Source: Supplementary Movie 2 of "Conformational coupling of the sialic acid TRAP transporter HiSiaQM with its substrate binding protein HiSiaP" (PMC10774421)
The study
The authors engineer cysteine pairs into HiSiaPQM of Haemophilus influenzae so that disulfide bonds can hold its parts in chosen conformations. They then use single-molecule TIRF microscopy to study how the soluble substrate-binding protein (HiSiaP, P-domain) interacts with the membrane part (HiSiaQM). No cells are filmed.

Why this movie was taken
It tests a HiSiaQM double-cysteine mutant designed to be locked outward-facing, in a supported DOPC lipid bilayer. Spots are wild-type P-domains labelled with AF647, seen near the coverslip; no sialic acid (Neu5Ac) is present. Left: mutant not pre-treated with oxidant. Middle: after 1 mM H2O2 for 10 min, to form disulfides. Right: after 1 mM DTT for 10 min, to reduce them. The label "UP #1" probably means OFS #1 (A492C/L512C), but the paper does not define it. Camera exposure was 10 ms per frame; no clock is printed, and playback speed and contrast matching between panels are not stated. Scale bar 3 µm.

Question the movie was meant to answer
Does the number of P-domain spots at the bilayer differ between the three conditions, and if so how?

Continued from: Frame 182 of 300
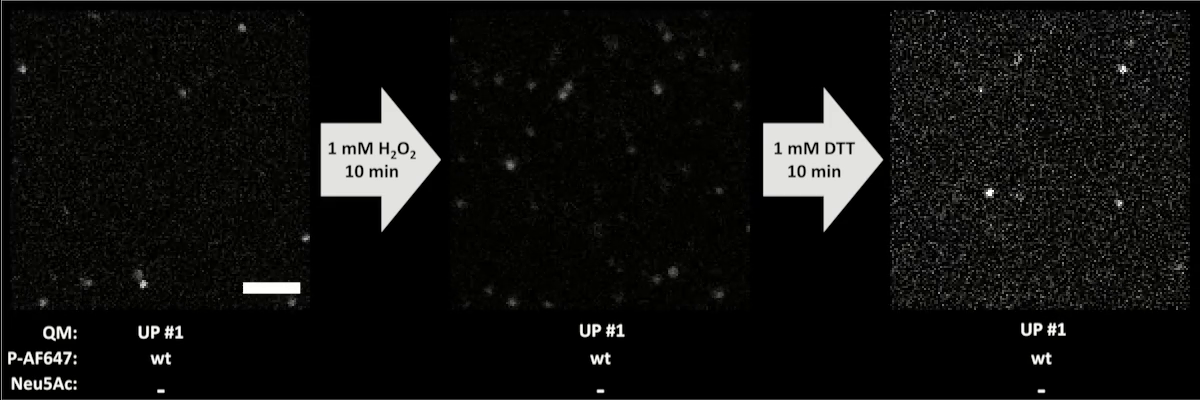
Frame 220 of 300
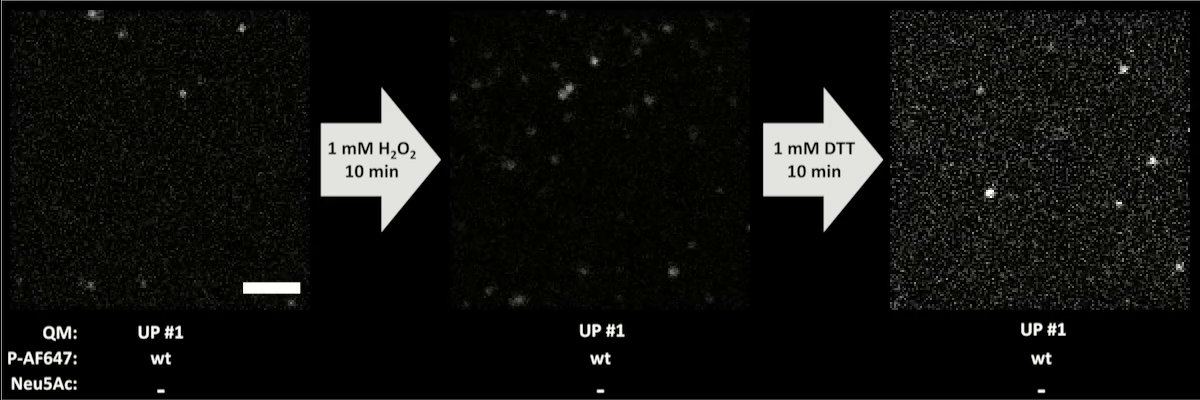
P-domains still occupy oxidized QM most heavily, with roughly twenty distinguishable sites, and replacement goes on. The left-central P-domain signal flares and then falls to a weak remnant, a lower-right cluster shrinks to one clear signal, and another arises near the upper-central pair, which fades and recovers in place. The flare may be overlapping P-domains or dye fluctuation. One signal right of that pair creeps steadily instead of switching, so some oxidized complexes are mobile.

After DTT, one anchor beside a persistent site goes from a trace to the brightest signal, then is lost, while one at the right lights up at the end. A faint signal keeps shifting near the top, and a brief, blurred trail below the centre suggests P-domain passing along the surface, though separate brief contacts would look similar. P-domain is therefore probably still available there.

The untreated bilayer loses left-hand and lower signals and gains two near the top, leaving about seven. With about six after DTT, the untreated-over-DTT ranking is no longer clear; bleaching and unequal contrast make this late comparison weak, whereas the oxidized excess remains clear.

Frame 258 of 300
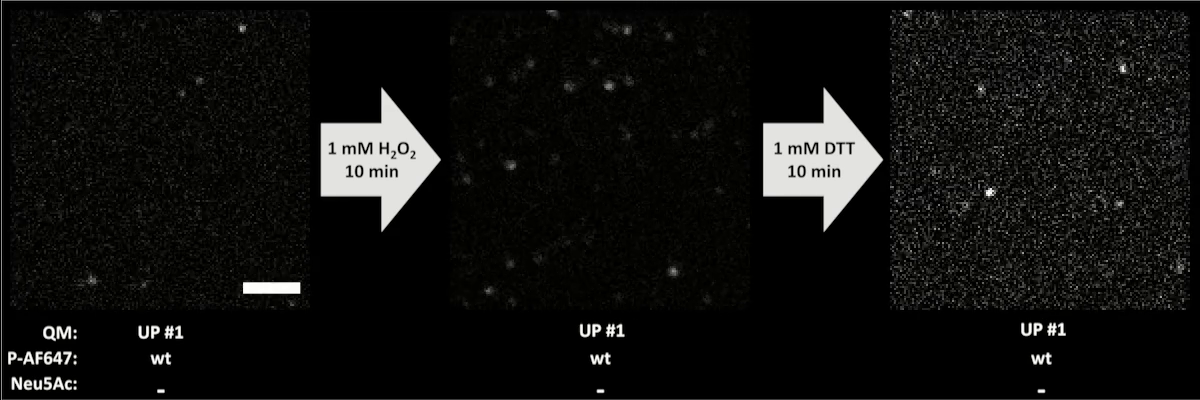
P-domains still crowd oxidized QM most, with roughly twenty distinguishable sites, and the same anchors are used repeatedly. The left-central signal flares, fades almost to nothing and is bright again at the end. An upper-central one goes dark, returns brightly and is lost. The close pair disappears while a site just below it lights up for part of the interval. Continued recovery argues against bleaching alone setting the count, although dye dark states still mimic rebinding.

After DTT, the right-hand P-domain brightens and is then lost. Brief, faint signals appear beside two established sites, and a faint one near the top shows up at successive positions about a micrometre or more apart before it is lost, probably a mobile P-domain, though separate contacts are not excluded. The bright sites that persist throughout may be sticking, so QM-dependent binding here could be even lower than the count suggests.

The untreated bilayer keeps one steady upper-right signal while a central one flickers in place. With about five to seven signals each, untreated and DTT remain indistinguishable.

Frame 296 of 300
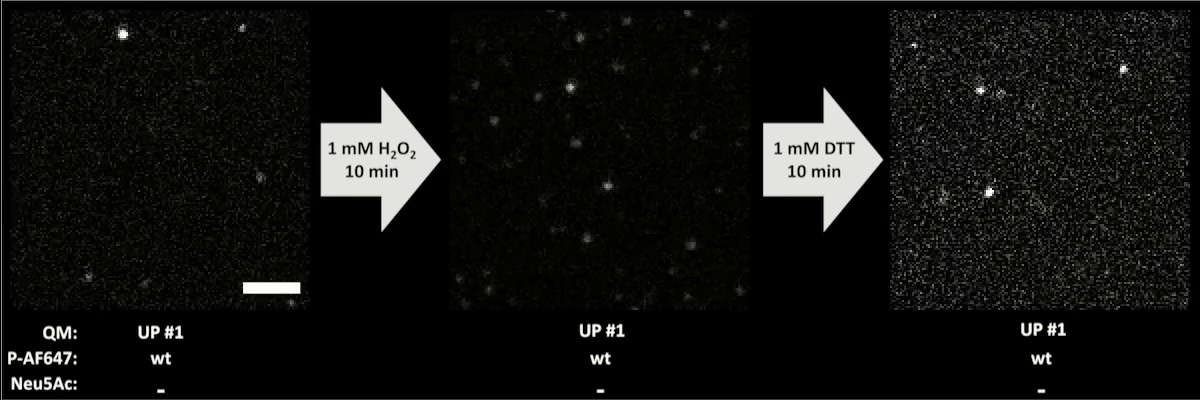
P-domains still occupy oxidized QM most heavily as the recording nears its end, with roughly twenty distinguishable sites. One upper-central signal goes dark and later returns brightly at the same place. Another just below the middle arises early and, after a short dip, holds to the end, while the left-central signal is finally lost. An upper-left signal drifts about a micrometre while staying compact, as a P-domain on a mobile QM would.

After DTT, a long-occupied right-hand site goes dark and stays dark, through release or bleaching. An upper site about a micrometre from a dim established one becomes bright and stays so for a dozen frames; the dim one remains visible beside it and brightens as the second fades. These are therefore probably two anchors rather than one drifting or hopping complex. Two bright sites persist throughout, and about five signals remain.

The untreated bilayer shows a central flare, then drops to only a few weak signals before an upper site that had merely flickered turns bright.

Oxidation therefore probably raises P-domain occupancy without Neu5Ac, and reduction largely reverses it. New signals still arise several times more often on oxidized QM, yet last no longer, which favours more frequent docking over slower release; locking itself is inferred rather than seen.

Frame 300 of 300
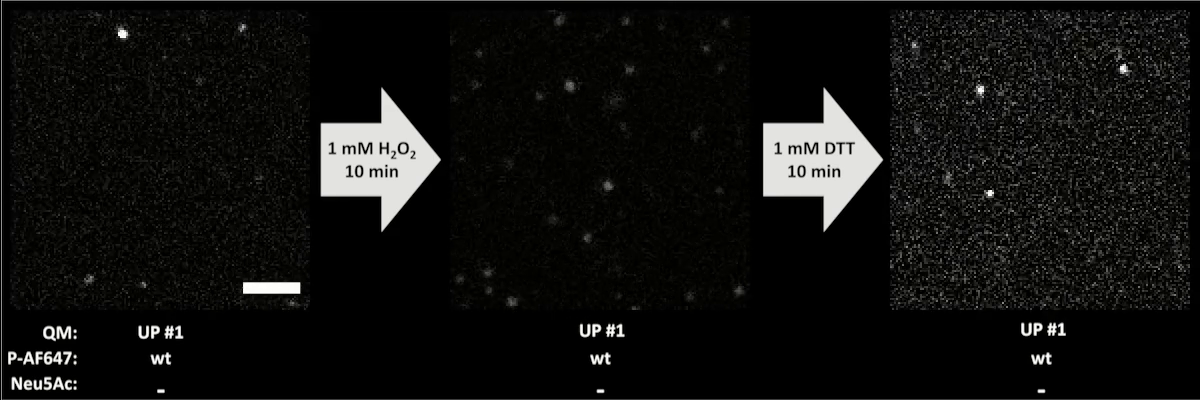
P-domains stay most abundant on oxidized QM to the last frame, with roughly fifteen or more distinguishable sites against about four or five in each other condition. Even over these few frames the oxidized bilayer exchanges signals: one in the left half, one just above the middle and one toward the lower right are lost, while sites along the lower edge strengthen and the central P-domain holds.

After DTT, a faint P-domain signal beside a persistent bright site lasts until the final frame and then vanishes. A blurred one farther down disappears and returns faintly nearby, fitting weak, repeated contacts or dye flicker. The lower persistent site dims sharply and partly recovers, so it is either fluctuating dye or more than one P-domain.

The untreated bilayer loses only its weak right-hand signal.

The movie therefore supports reversible, oxidation-dependent P-domain occupancy without Neu5Ac, probably through an outward-facing lock. Controls for QM-independent sticking and bleaching would be needed to prove it.

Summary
HiSiaPQM imports sialic acid: soluble P-domain delivers Neu5Ac to membrane QM, which from other work probably moves it by an elevator mechanism. Here an engineered disulfide should hold QM outward-facing, and labelled P-domains report docking without Neu5Ac.

At frame 1, P-domains occupy about 35 clear sites before oxidation, 80 to 100 after H2O2 and about 12 after DTT. Most stay in place, so their anchors are probably QM pinned by the support. A minority move: one untreated P-domain drifts about 1.5 µm in 87 frames, and moving signals are commonest after H2O2. Individual signals also vanish, appear or return at the same site through unbinding and rebinding, or through dye dark states.

By frame 182, counts have fallen to about 25, 11 and 6 for H2O2, untreated and DTT. From frame 220, untreated and DTT are similar. At frame 300, oxidized QM retains roughly twenty sites, against about five in each other condition. With no clock, only frame numbers are certain; at one 10 ms exposure per frame, 300 frames would span about 3 s.

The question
Yes, the number differs. H2O2-treated QM carries the most P-domain spots, and DTT returns the number to the untreated level or below. The oxidized excess is obvious at frames 1, 17 and 62 and survives at 182 and 300. Untreated exceeds DTT early, but the two are hard to distinguish from frame 220.

The movie answers the count question clearly for these fields. It supports only partly the explanation that outward-locked QM binds P-domain better: one field per condition is shown, disulfide formation is not seen, and sticking, bleaching and unequal contrast are uncontrolled.

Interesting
First, more frequent docking seems likelier than slower release. After frame 100, new signals arise about four or more times as often on oxidized QM as in either other condition, yet last a median of about ten frames both there and untreated. Dye recovery, broken tracks of moving spots and unequal P-domain concentration could contribute, so I am moderately confident. Titrating P-domain and tracking dwell times would test this.

Second, some P-domains stay visible while travelling, so they probably ride on mobile QM or slide between contacts. I am confident they move, not what carries them. Two-colour imaging with labelled QM would show whether both move together.

Third, two bright sites after DTT are occupied throughout, and a third until about frame 267, while other signals turn over. They may be sticking, aggregates or QM that escaped reduction. Bilayers without QM, and cysteine-free QM, would distinguish these.

